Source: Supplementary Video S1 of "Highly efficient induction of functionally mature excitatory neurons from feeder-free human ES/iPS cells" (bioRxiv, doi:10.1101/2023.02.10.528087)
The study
The authors develop a stepwise culture method to turn human pluripotent stem cells into cortical excitatory neurons. Neural progenitors are dissociated and replated on day 15 in a neuronal medium, and the resulting cells are tested for marker expression, electrical activity and responses to toxic agents.

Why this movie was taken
It is the earliest of four calcium recordings made at different culture ages (15+7, 15+21, 15+36 and 15+94 days). Here the cells are 7 days after replating. They are loaded with the calcium dye Fluo-8 (shown in grey, brighter when calcium rises); no drug treatment is mentioned for this movie. The cell line is probably 201B7 human iPS cells, but this is not stated for the movie. Single panel, widefield fluorescence, one frame every 750 ms for 2 min (161 frames). No printed clock; scale not given.

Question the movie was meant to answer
Does calcium change in the cells at this culture age, in which cells, and how are any changes related in time between cells?

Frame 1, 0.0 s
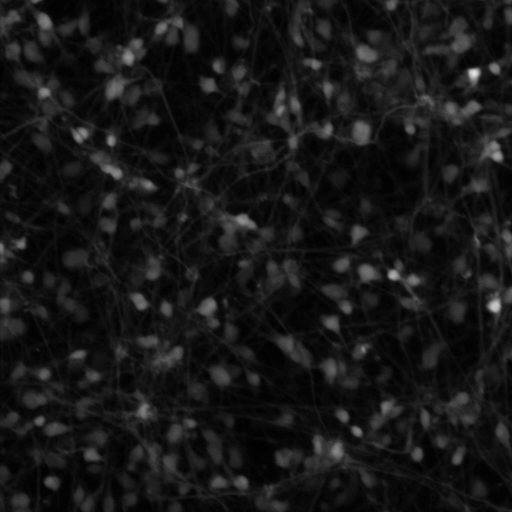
This is a young human cortical culture: progenitors replated a week ago are becoming excitatory neurons and already wiring the dish. Small round, teardrop or spindle-shaped somata lie singly or in loose clusters, and thin neurites cross between them, some gathered into long bundles that link neighbouring clusters. Contact is therefore possible, but the dye cannot show whether working synapses exist, or separate neurons from remaining progenitors.

Resting cells keep cytosolic calcium near 100 nM by pumping it out or into the ER. In neurons, action potentials open voltage-gated calcium channels, and the soma brightens quickly, then fades over about a second or more as calcium is cleared. Immature neurons and progenitors can also produce slower rises through store release or gap junctions. The recording asks which cells do this spontaneously, and whether they act alone or together. At 750 ms per frame, single spikes will not be resolved.

Most somata now show low to moderate Fluo-8 signal, with a few much brighter ones scattered among dim neighbours, so there is no sign of a network-wide calcium rise at this instant. Those bright cells may be mid-transient, but heavier dye loading, rounded shape or poor health with high resting calcium would look the same; only change over time can decide.

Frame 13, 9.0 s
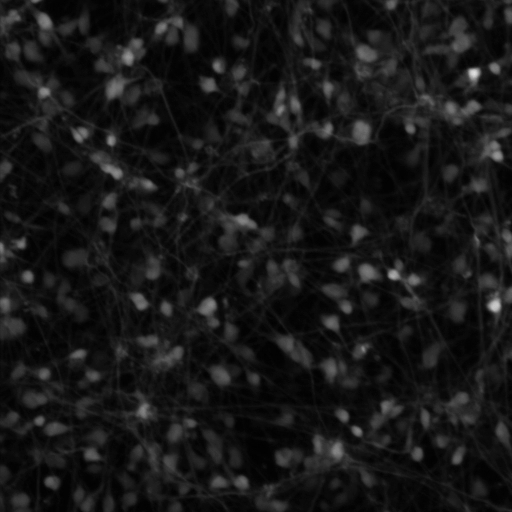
A small minority of these young cells is already signalling while most hold cytosolic calcium steady, with influx and leak balanced by pumping; no shared rise passes through the clusters. About one soma in twenty shows a quick, modest rise in these nine seconds. A large oval soma below and left of centre, for instance, gains about a quarter of its signal near 6 s, within two to three seconds, then starts to fade. A dim soma right of centre, beside a bright teardrop-shaped cell, does the same twice, near 3 and 9 s. A fast rise with a slower fall suggests entry during a spike or short burst, followed by clearance, although ER release is possible.

One small round soma near the left edge behaves differently. It climbs steadily from about 3 s and is nearly 40% brighter by the end, while its neighbours stay level. A rise without a peak outlasts a single spike, so sustained depolarization, repeated firing or slow store release is likelier.

The few very bright somata stay bright throughout, which makes a brief transient unlikely; dye loading, compact shape or persistently high calcium in a stressed cell fits better.

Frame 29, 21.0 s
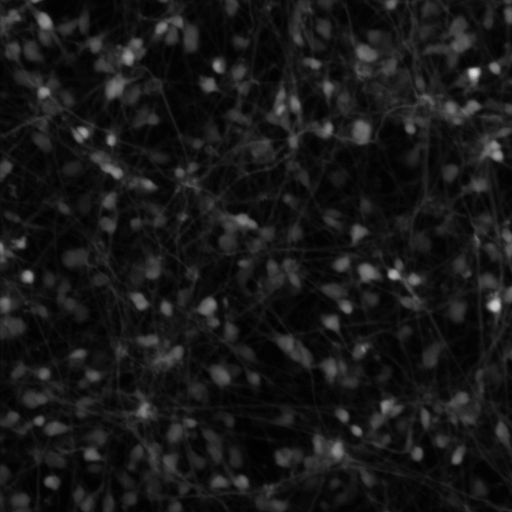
Calcium signalling is cell by cell but more common than a glance suggests: roughly one soma in sixteen rises in these twelve seconds, mostly in small steps of 10-30% that fade afterwards. In the touching pair on the upper-left bundle, the right-hand cell jumps by about a quarter within some 1.5 s near 11 s, fades, and jumps again near 18 s. Such sharp onsets fit spikes or short bursts opening voltage-gated channels better than slow leak from stores, though Fluo-8 cannot exclude a fast ER release. Its partner drifts down throughout, so the two cells do not share this signal; strong gap-junction coupling between them is unlikely, while weak coupling could go unseen.

Two cells accumulate calcium instead. The left-edge soma gains about 40% more. A dim soma in the upper-left cluster nearly doubles in successive steps a few seconds apart, each arriving before the last has cleared. That staircase is what repeated firing with slow removal would give. The brightest somata remain steady, still favouring dye loading or high resting calcium.

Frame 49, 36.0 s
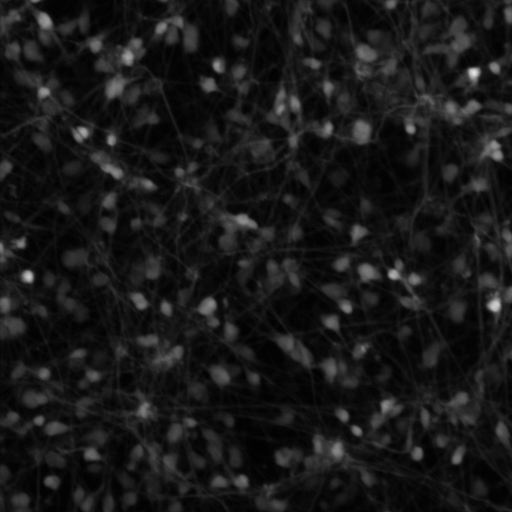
Several cells keep adding calcium in steps while most of the culture holds level. The touching pair on the upper-left bundle is active in both members but at different times: the left-hand cell steps up by about 15-20% near 22 s, and the right-hand cell steps near 26 and 31 s to a peak near 32 s, then falls. Independent onsets in touching cells argue for separate firing rather than calcium passing freely between them.

The left-edge soma climbs by another fifth without a drop, so entry still outpaces removal; sustained depolarization, store-operated entry or failing calcium control in a stressed cell could each do this. The soma in the upper-left cluster continues its staircase and is now more than twice as bright as at the start, and its processes show up more clearly as it fills.

Right of centre, the dim soma beside the teardrop-shaped cell rises again near 26 and 30 s. A separate round soma a little over one cell diameter away rises with it each time, as it also did earlier. This is the first hint of two cells acting together, through coupling, a shared input or overlapping processes. The teardrop-shaped cell that touches the dim soma does not follow that timing.

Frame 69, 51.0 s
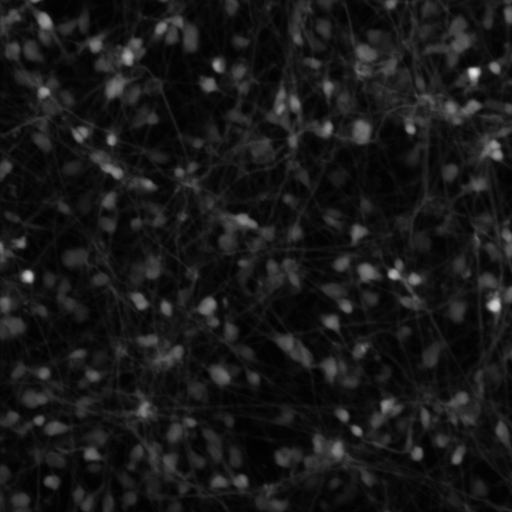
The dim soma beside the bright teardrop-shaped cell, right of centre, fires another calcium transient, one of a series. It sinks to its lowest level so far by about 40.5 s, brightens by about a third within two seconds, decays over several seconds, then rises again near 48 s. A fast rise with a slower fall, repeated, is what spikes or short bursts through voltage-gated channels would produce, followed by pumping and ER uptake; rhythmic ER release is also possible. The round soma nearby rises at both times, by about 10%, so these two cells again appear to share a signal. The touching teardrop cell does not join: it rose near 33 s and decays throughout, so contact alone does not spread the event.

In the pair along the upper-left bundle, the right-hand cell falls smoothly by about a quarter, and its partner declines more slowly until a fresh rise near 51 s. This reversibility favours signalling over damage. A previously dim soma left of centre jumps by about a fifth near 38 s and holds, and the right-hand cell of the bright pair right of centre makes its first step up near 42 s. The left-edge soma stays bright, its gain slowing.

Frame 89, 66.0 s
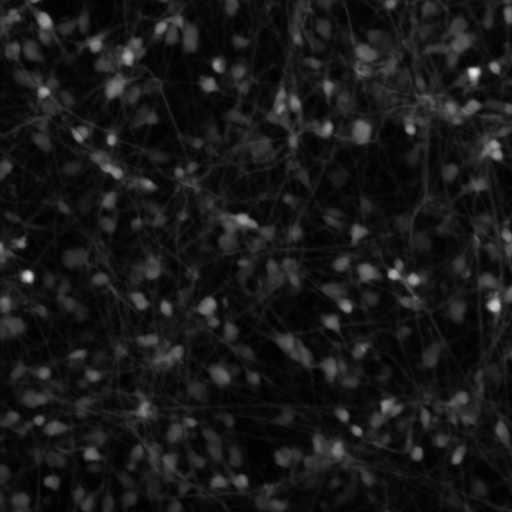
Repeated discharge, not a lone event, is what the dim soma beside the teardrop-shaped cell shows. After a long pause it sinks to its lowest level near 57.5 s, rebounds by about 40% by 59 s, and rises again near 64 s. The round soma nearby rises with it both times. Its pumps and stores clear each load only partly before the next, giving a sawtooth. The teardrop cell keeps its own schedule, rising near 52 and 64 s.

In the bright pair right of centre, the right-hand cell gains about a fifth in two steps, near 53 and 65 s, with little loss between them, while its partner varies by only a few percent. Steps that add up suggest entry that is slow to clear. The dim soma left of centre also climbs in steps and is now nearly three times its starting level, with its neurite brightening alongside. By contrast, a small soma at the top, right of centre, has been dimming steadily since about 30 s without any event, which shows how slowly some of these cells clear calcium.

The left-edge soma gains little more and does not recover, so sustained entry or stress still fits. No rise is shared across the clusters.

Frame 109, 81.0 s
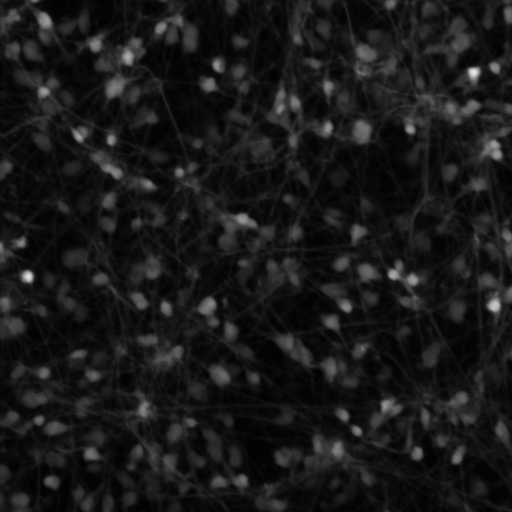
Calcium events stay sparse, but this interval holds one of the largest. The small soma at the top, right of centre, which had dimmed for over half a minute, gains about half its signal within three seconds near 67 s, then begins another slow decline. The long silence and abrupt onset fit a burst of spikes that opens voltage-gated channels, followed by slow clearance.

Along the upper-left bundle, both cells of the touching pair step up near 68 s, the right-hand one more strongly; the left-hand one steps again near 72 s on its own. One shared onset among several separate ones may be coincidence or an occasional common input. Farther along, the small soma at the neurite junction, flat since the start, jumps by more than a quarter near 78 s and holds. Its onset does not match the pair's, so nothing shows a signal travelling down the bundle.

The dim soma beside the teardrop-shaped cell rises again near 70 and 76 s, with the round soma nearby. In the bright pair right of centre, the right-hand cell slips back slightly, which would fit clearance. The left-edge soma stays high.

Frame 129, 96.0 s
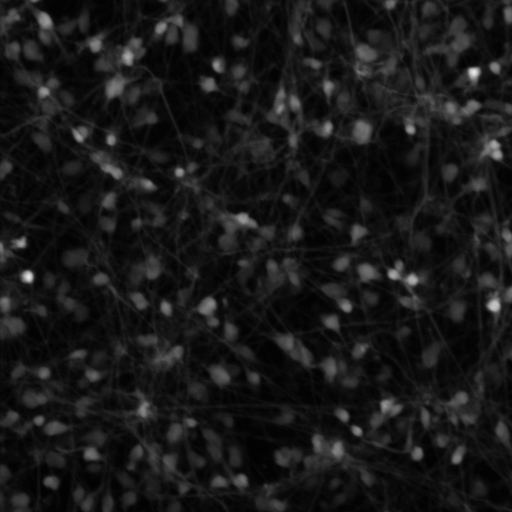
Cells on separate schedules continue to fire and fill with calcium, while most of the culture rests and no rise crosses the clusters. A small soma just above the persistently bright left-edge cell, near level until now, gains about 30% in two steps, near 81 and 92 s, and is still raised at the end. Two abrupt steps fit repeated bursts with slow clearance better than a steady leak. The bright neighbour shows no matching step, so a signal passing between them is unsupported.

Along the upper-left bundle, the soma near the neurite junction climbs further from about 92 s. Both cells of the touching pair step up together near 87 s, the second time they have coincided; since each has also risen alone, an occasional shared input is likelier than strong coupling. The small soma at the top, right of centre, fires again near 84 s.

The dim soma beside the teardrop-shaped cell rises near 82 and 92 s, keeping its rhythm of one event every six to ten seconds, and the round soma nearby rises with it each time. Such regularity could come from a pacemaking membrane current or a store-release cycle, which this dye cannot separate.

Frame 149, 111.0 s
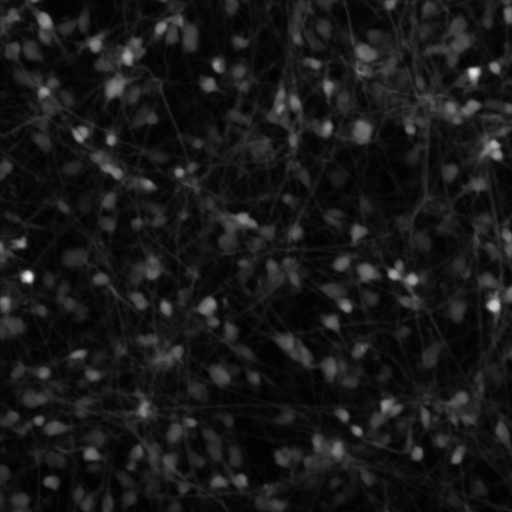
Individual cells are still shifting calcium on their own schedules, and this interval adds evidence that the rises reverse. The small soma just above the persistently bright left-edge cell, raised at 96 s, fades over the following seconds, so its pumps and stores can clear the load. A small bright soma at upper right loses about a quarter of its signal in a smooth fall from about 97 s, after staying raised for most of the preceding minute. Both favour reversible entry or store release over damage.

Meanwhile a spindle-shaped soma at lower left gains about 40%, mostly between 101 and 104 s, and stays raised while nearby cells hold level. In the touching pair on the upper-left bundle, the right-hand cell clearly fires, jumping by over a quarter near 102 s and again less strongly near 109 s; its partner, which last stepped near 99 s, is fading. The small soma at the top, right of centre, fires near 105 s.

The dim soma beside the teardrop-shaped cell and the round soma nearby rise together near 99 and 107 s. Apart from such local pairing, gains and losses occur in separated cells with no visible wave, so sparse intrinsic activity remains likelier than network drive.

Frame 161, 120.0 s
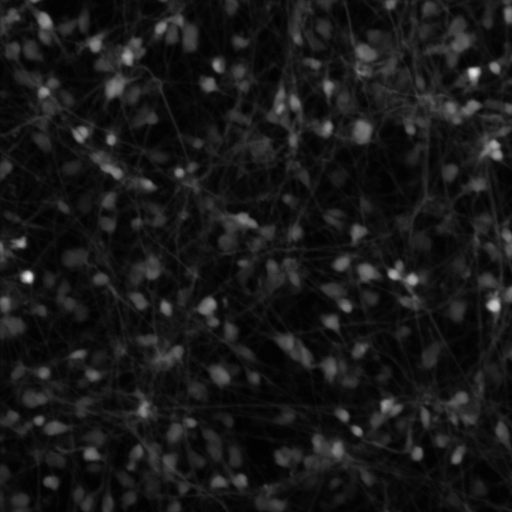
Sparse, repeated discharges continue to the end while most cells hold steady and no shared rise crosses the clusters. The right-hand cell of the upper-left pair jumps by about a quarter near 115 s. The large oval soma below and left of centre fires near 113 s, and the dim soma beside the teardrop-shaped cell rises near 112 and 116 s as the round soma nearby climbs to its highest level. The soma just above the left-edge cell regains signal near 114 s, while the lower-left spindle-shaped soma and the small soma at upper right fade. The bright left-edge cell never clearly recovers, so high resting calcium or stress remains likely there.

Over the two minutes, roughly one soma in six made at least one quick calcium rise and about one in ten made three or more, some every 8-12 s. In the teardrop-shaped and large oval cells, a long neurite rises and falls with the soma within about one frame. Electrical excitation invading the axon is the likeliest cause. The culture therefore holds excitable cells firing mostly independently, with one neighbouring pair that nearly always rises together. This does not exclude silent synapses, undetected single spikes, or rarer network events.

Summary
Young neurons and remaining progenitors hold resting calcium low by pumping it out of the cell or into the ER. Depolarization, voltage-gated entry or store release raises it, and Fluo-8 reports the result. A week after replating, most somata kept steady calcium for two minutes, but roughly one in six made at least one quick rise of about 10-50%, and about one in ten made three or more.

The typical event rose within about 1-3 s and fell over several to tens of seconds. The dim soma beside a teardrop-shaped cell repeated it about every 8 s, and the large oval soma below and left of centre about every 10 s. In the oval and teardrop-shaped cells a long neurite rose and fell with the soma, which fits spikes invading the axon. A few cells accumulated calcium instead: the left-edge soma and one in the upper-left cluster roughly tripled, mostly within the first minute, a dim soma left of centre tripled in steps, and the right-hand cell of the bright pair (from 42 s) and the neurite-junction soma (from 78 s) stepped up and stayed raised.

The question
Largely answered. Calcium does change at this age, in a minority of somata, as repeated transients and as sustained rises. Timing is mostly independent: no culture-wide rise or travelling wave occurred. One local exception is the dim soma beside the teardrop-shaped cell and a round soma nearby, which rose together in nearly every event, whereas the touching teardrop cell kept its own schedule. The upper-left pair coincided only near 68 and 87 s. In the authors' recording at 15+94 days, by contrast, nearly all cells rise together repeatedly. Other human stem-cell-derived networks were likewise mainly asynchronous before three weeks of adherent culture (PMC5845705). The movie cannot separate neurons from progenitors, identify the calcium source, or exclude undetected single spikes, silent synapses or rarer network events.

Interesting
1. The left-edge and upper-left somata began their sustained rises within the first seconds of recording, and the average soma brightened by about 6% over the first 40 s. Illumination may therefore contribute, although other cells began later (moderate confidence). Vary the light dose, add a death marker, and compare tetrodotoxin, calcium-channel block and store depletion.

2. Touching did not predict co-firing: the teardrop cell and its dim neighbour fired separately, while that neighbour and a cell slightly farther off fired together. Gap junctions, a synapse, a common input or overlapping processes could link the latter; early synchrony in other human stem-cell cultures has been proposed to depend on gap junctions (PMC5845705). Paired recording, dye transfer and carbenoxolone would test it.

3. Several cells were close to rhythmic, each at its own interval. An intrinsic pacemaking current or a store-release cycle could do this (source unknown). Faster imaging of soma and neurite, with tetrodotoxin, would show whether spikes drive each cycle.

